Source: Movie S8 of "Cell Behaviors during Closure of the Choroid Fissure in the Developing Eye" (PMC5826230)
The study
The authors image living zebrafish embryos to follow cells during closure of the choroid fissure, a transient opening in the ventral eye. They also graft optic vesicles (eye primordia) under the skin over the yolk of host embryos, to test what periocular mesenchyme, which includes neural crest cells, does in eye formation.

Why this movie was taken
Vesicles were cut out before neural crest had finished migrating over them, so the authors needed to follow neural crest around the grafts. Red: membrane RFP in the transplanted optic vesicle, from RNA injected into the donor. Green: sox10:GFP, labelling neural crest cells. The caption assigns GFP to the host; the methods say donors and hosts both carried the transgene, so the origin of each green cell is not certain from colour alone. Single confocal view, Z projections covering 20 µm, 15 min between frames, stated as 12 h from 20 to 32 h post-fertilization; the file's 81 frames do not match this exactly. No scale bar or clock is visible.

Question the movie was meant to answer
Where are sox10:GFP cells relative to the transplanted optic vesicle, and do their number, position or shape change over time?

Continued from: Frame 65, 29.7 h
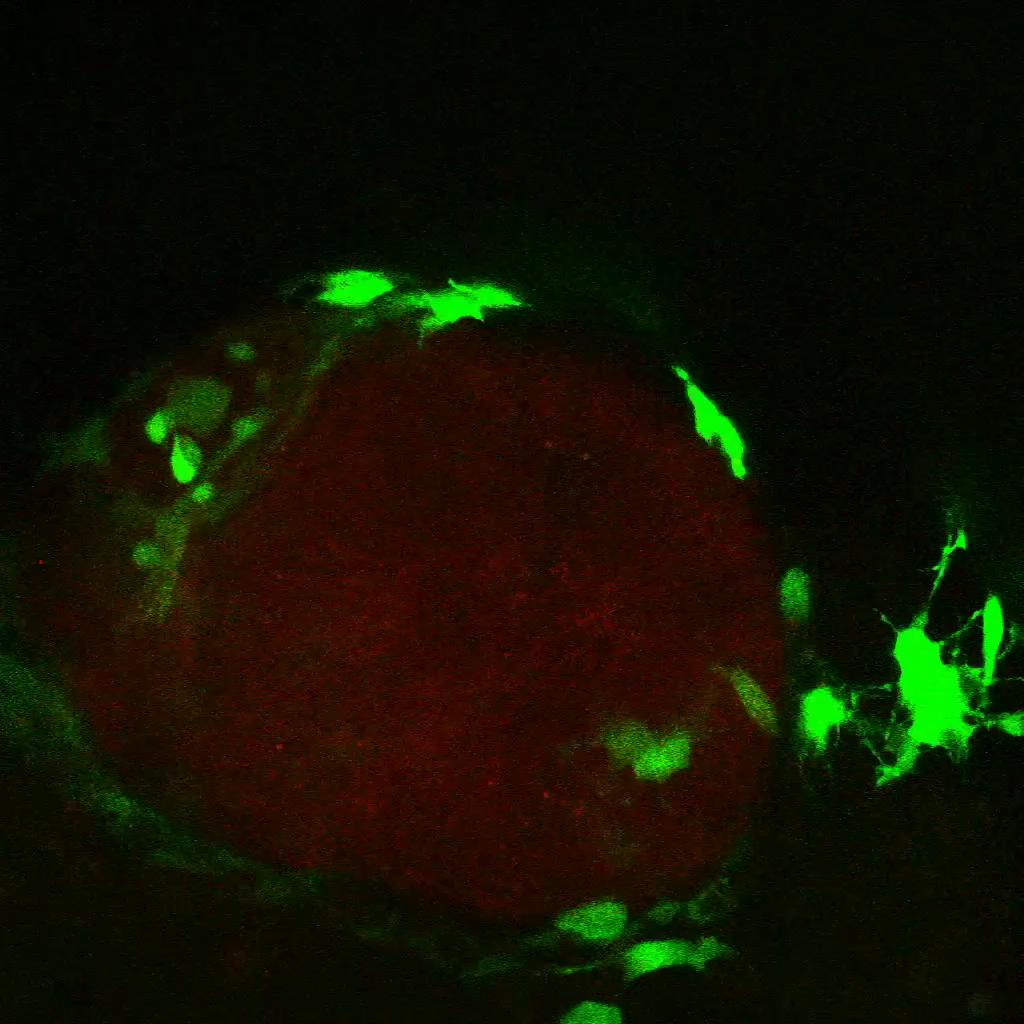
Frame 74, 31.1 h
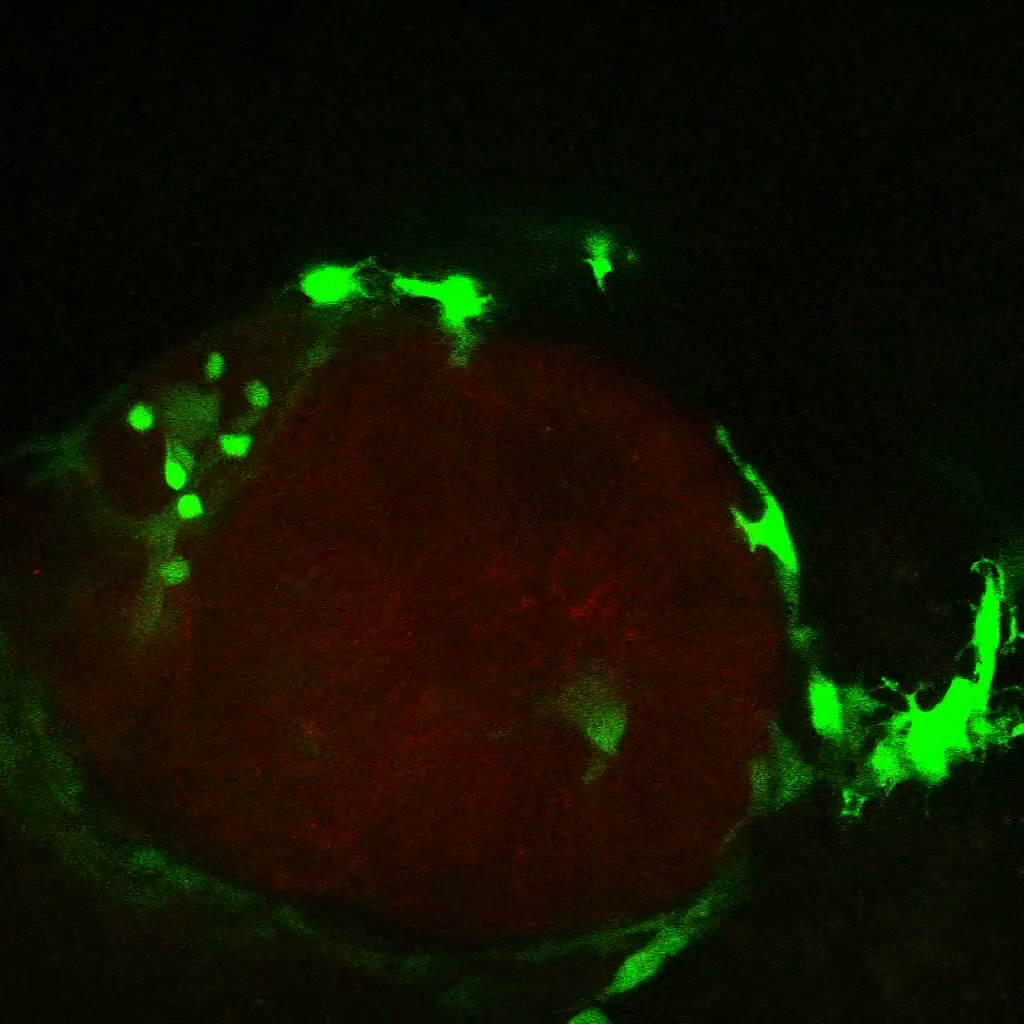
Crest cells are linking up into a nearly continuous, though thin, sheath along the convex side of the graft. The slender upper cell glides on toward the convex-side group, drawing out a long tail, while a dim cell beside the group elongates to meet it by 30.6 h. After near-contact the slender cell advances little and sprouts a side branch toward the retina, perhaps through contact-dependent repolarization.

The dim spindle slides off the retina by 30.2 h, broadens, and settles against the margin by 31.1 h, so it was probably crawling over the surface rather than invading. Strung-out crest at the yolk-facing edge now nearly reaches it. The docked cell shortens its outward process and forms a tail the opposite way. The spiky cell loses its upward process and joins, or overlaps, a neighbouring spindle. A new crest cell begins to show outside the upper margin from about 30.6 h.

In the lobe, the compact GFP bodies become more numerous and brighter, while the cleft strand behind them dims. The flask-shaped cell is still there with its process, about ten hours after it first stood out. Persistence and rising GFP argue against fragmentation and death, and fit cells entering the lobe and differentiating there. In normal embryos, sox10:GFP cells gather in the olfactory epithelium at 29–33 h (PMC3601810), although whether they come from crest or placode is disputed (PMC5749950).

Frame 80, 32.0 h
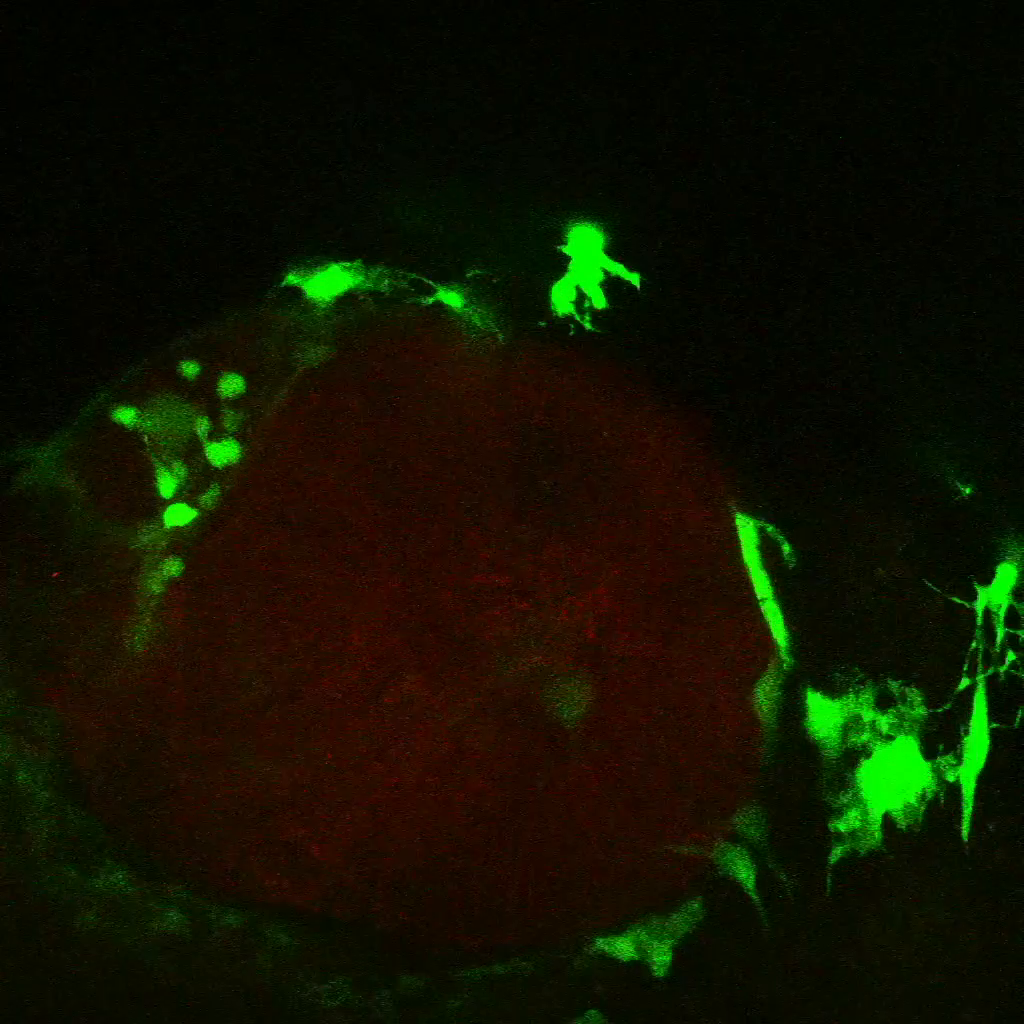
Crest cells are sorting into a thin surface layer against the retina and a looser outer cluster. The slender cell withdraws its upper tail by 31.5 h and turns its side branch into a long front along the margin; by 32.0 h its former body is only a thin hook, as expected when a new protrusion wins and the old ones retract. The dim cell ahead shifts along the margin and flattens. The settled spindle moves toward the yolk-facing edge. There another crest cell rounds up from 31.2 h, becomes nearly spherical by 31.5 h, elongates at 31.8 h and shows two bright, similar-sized parts separated by a dim gap at 32.0 h. This sequence suggests mitosis and probable division, though the last frame leaves separation unconfirmed.

These departures reopen gaps, so the sheath was transient. The spiky cell and neighbouring spindle pull apart, leaving fine bridges. The cell outside the upper margin brightens and becomes multi-armed, probably rising into depth, while the docked cell rounds and dims, perhaps leaving it.

The lobe now holds about eight or nine compact GFP bodies, some with short processes, where only a few were visible at 28.7 h. By the end, far more crest is visible around the graft than at 20 h, but coverage remains patchy.

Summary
The donor retinal epithelium survives as a compact graft, while sox10:GFP crest cells use its surfaces as migration routes. At 20.0 h its cells are radially aligned, and sparse crest lies mainly in the cleft beside the smaller lobe, leaving the convex side almost bare. Crest appears there by 23.0 h. One cell docks and moves onto the graft by 24.6 h through protrusion, body translocation and rear retraction, then crawls over the lower retina, probably on its surface.

From 25 to 30 h, more cells enter view, spread along the margin, reverse and regroup. Protrusion is probably actin-driven and guided by basal matrix and cell contacts, but none of these is labelled. A nearly continuous sheath at 31.1 h reopens by 32.0 h, leaving flattened margin cells beside a looser outer cluster. Meanwhile the cleft chain dims and compact, brightening GFP cells accumulate in the lobe, which is probably co-transplanted olfactory placode. RFP falls to roughly a third, probably from bleaching or dilution of the RNA-derived protein; weak radial alignment remains, so there is no sign of disorganization, but late detail cannot be judged. Times are nominal: at the stated 15 min interval, events would take about 1.6 times longer.

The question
The movie answers this partly. Crest lies in the cleft, over the lobe and at the yolk-facing edge at 20.0 h; on the convex side by 23.0 h; and around much of the visible margin by 27.1–32.0 h. The area occupied by GFP rises about fivefold, most of it on the convex side, but coverage remains patchy. Positions and shapes clearly change: cells become spindle-shaped, multipolar or flattened, and several travel along the margin. The increase is less certain as a true rise in number, because cells enter and leave the imaged depth and overlap in projection; one probable division is seen, at 31.2–32.0 h. In the companion graft movie, bright outside crest stays well away and the convex side remains almost bare, so recruitment varies between grafts. Host or donor origin, invasion and any effect on eye formation remain unresolved.

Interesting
1. Compact GFP cells build up in the lobe, from a few to about eight or nine between 28.7 and 32.0 h; one flask-shaped cell with a fine process persists from about 21 h. They brighten rather than fade, so neuronal differentiation is more likely than death. In the normal zebrafish nose, sox10:GFP-positive microvillous neurons brighten and become teardrop-shaped from about 24 h (PMC3601810); whether they come from crest or placode is disputed (PMC5749950). Confidence is moderate for a living, differentiating population and low for its identity. A trpc2b reporter and HuC/D staining, with a caspase reporter, would test it.

2. Outer cells look brighter and spikier than many cells on the graft, especially at 29.7–32.0 h. They could be a different crest lineage. Confidence is low, because their GFP is saturated, depth affects brightness and some margin cells are just as bright. Photoconverting single cells and later staining for mitfa and foxd3 would test this.

3. Crest cells repeatedly reverse or repolarize near neighbours, most clearly when two tips meet at 27.7 h and both cells then turn away, and again at 29.1 h and 30.6–31.5 h; yet thin threads also join them. Contact repulsion and adhesion may together keep coverage patchy. Confidence is moderate for the behaviour and low for the mechanism. Faster 3D imaging with mosaic N-cadherin or Wnt/PCP disruption, plus single-cell ablation, could test it.

